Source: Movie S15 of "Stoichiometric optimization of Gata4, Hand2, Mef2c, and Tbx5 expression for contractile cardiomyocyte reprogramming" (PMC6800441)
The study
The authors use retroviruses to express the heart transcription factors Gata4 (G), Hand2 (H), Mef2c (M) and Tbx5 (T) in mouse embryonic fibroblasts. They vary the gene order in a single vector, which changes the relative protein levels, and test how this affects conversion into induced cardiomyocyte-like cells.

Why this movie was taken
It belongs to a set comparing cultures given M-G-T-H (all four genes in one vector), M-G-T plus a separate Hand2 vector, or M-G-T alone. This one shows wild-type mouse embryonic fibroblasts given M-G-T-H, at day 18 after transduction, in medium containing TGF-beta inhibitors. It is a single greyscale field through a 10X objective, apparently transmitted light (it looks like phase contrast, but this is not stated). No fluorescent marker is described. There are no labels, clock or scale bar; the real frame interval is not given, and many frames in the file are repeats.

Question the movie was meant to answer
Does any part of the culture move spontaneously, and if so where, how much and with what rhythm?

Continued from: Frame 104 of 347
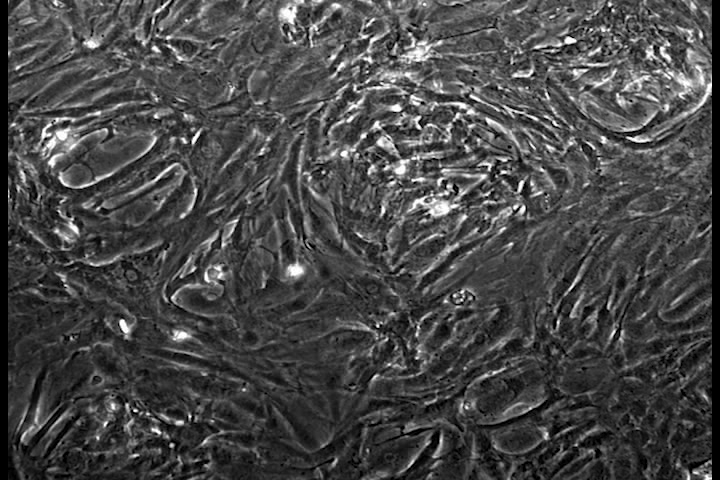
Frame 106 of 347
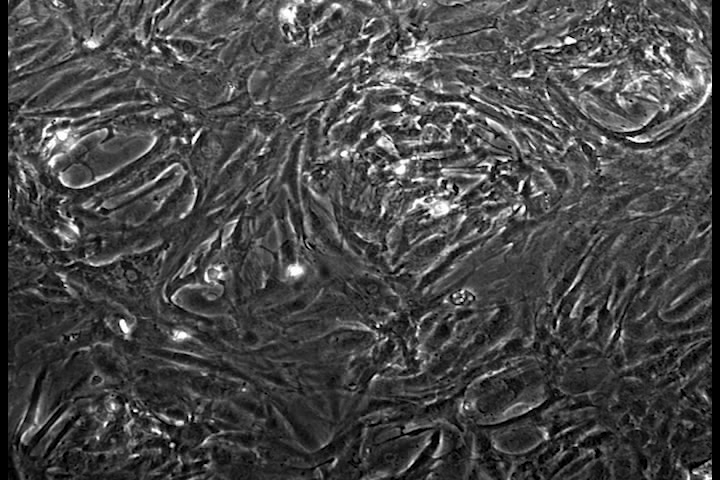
Activity moves from the strand to the bright clump next to it. Over this two-frame step the strand beside the smooth-edged areas loses its shortening, although its outer end has not yet returned, and the clump closes by 3-4%. The mound's lower edge begins to let go, while cells in its lower part relax.

The clump also followed the strand by a few frames at one earlier beat, so excitation may sometimes spread between them, or the strand's pull may stretch the clump and help it fire. The order was reversed at another beat, however, so neither cell consistently leads. The incomplete return of the strand's outer end could be slow relaxation or the clump pulling on it through shared attachments. The vesicle-filled cell, the spindle cells near it and the cells bridging the mound and second cluster remain still, so this exchange is confined to a few neighbouring cells.

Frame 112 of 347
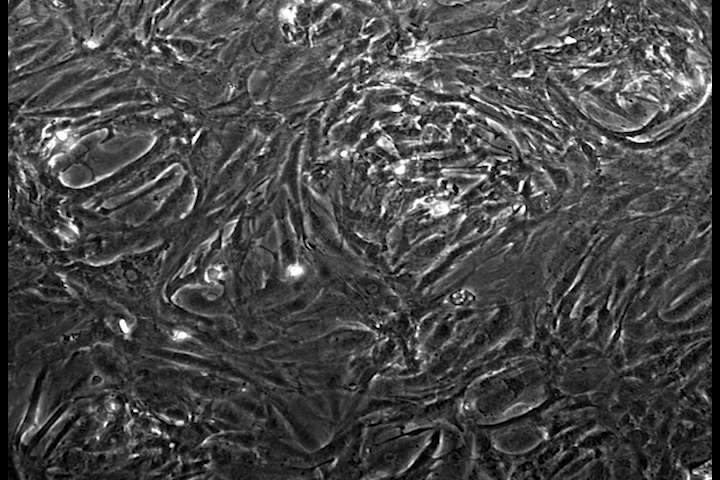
The bright clump beside the smooth-edged areas relaxes by frames 110-111, about 27 frames after the start of its previous beat's release, while two other patches contract. The dark, rough-textured patch beside the vesicle-filled cell draws in again at that point, some 12 frames after its last contraction, and cells inside the mound shift and begin to recover. The mound's lower edge and the strand settle back.

The rough patch is among the most frequent beaters in the sheet, with gaps that vary from about 12 to 24 frames. Its converted cell probably reaches threshold quickly, or receives extra excitation from the mound's edge nearby, but the two often beat apart. The interior of the mound has coincided with it once before, so some mechanical or electrical link there is possible. The long bundles below the mound and the vesicle-filled cell stay in place, which shows that these contractions are too small or too well anchored to strain the wider sheet.

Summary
The culture is a crowded mix of spindle-shaped cells, broad thin cells and multilayered mounds, 18 days after fibroblasts received Mef2c, Gata4, Tbx5 and Hand2 from one vector. In other work, blocking TGF-beta signalling brings beating forward to about day 11 in cultures given these factors (PMC4579788), and adding Hand2 to the other three raises the number of contracting cells about eight-fold (PMC6482135).

Here many small patches twitch and recover while the tissue between them stays still. The mound's lower far flank, its lower edge and a strand beside the smooth-edged areas shorten by about 4-7% and spring back within a few frames. The bright clump, the mound's interior, the dark patch beside the vesicle-filled cell and two parts of the second cluster also move repeatedly. Converted cells are probably firing, raising calcium and shortening their sarcomeres, while matrix and passive fibroblasts pull them back, but the movie reports only the movement. No fibroblast visibly crawls. The clip holds 38 different images, about one every three frames. It lasts 115 frames and is then repeated, so frames 116-347 add no new beats.

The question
Yes, parts of the culture move spontaneously. Roughly 16 to 23 separate spots, covering about 2-7% of the field, move clearly; several probably belong to the same cell or patch. Most shifts are small. The largest is the second cluster's border cell, displaced around frames 22-25, 35-40 and 71-75.

There is no single rhythm. The mound's lower edge contracts near frames 23, 44, 65, 74, 92 and 104, at gaps of about 9 to 21 frames. The strand peaks near frames 17, 50 and 104, with a weaker pull near 83; the second cluster's far side peaks near 17, 50 and 83. The far flank beats strongly near 5, 71 and 101, and more weakly near 17 and 44. If the file plays in real time at the usual 30 frames a second, gaps of 21 to 33 frames mean about 55 to 85 beats a minute, but that speed is not confirmed. Very brief beats could fall between images. Striping every 15 frames comes from interleaved video images; it marks places that moved, but its spacing is not a beating rate.

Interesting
1. Neighbouring patches beat out of step. The strand leads the bright clump near frames 50-57 but follows it near 80-85. Incomplete gap-junction coupling between small converted islands could explain this, as could separate intrinsic pacemakers. I am confident of the different timings but not the cause. Calcium imaging with connexin 43 staining, before and after a gap-junction blocker, would separate these.

2. The strand and the second cluster's far side, on opposite sides of the field, move together three times at 33-frame intervals and then part. Long-range coupling is possible, but similar intrinsic rates are simpler. I have low confidence in a link, because the tissue between is mostly still and the clip is short. A longer voltage-dye recording, or cutting the sheet between them, would test it.

3. The smooth, curved-edged areas and the vesicle-filled cell stay nearly still while cells beside them contract. They could be unconverted, senescent or stressed cells, or poorly attached to the contractile ones. I am confident that they move far less than the active patches, but not of their identity. Cardiac troponin T, senescence and viability stains on the same field, aligned with a movement map, would help.

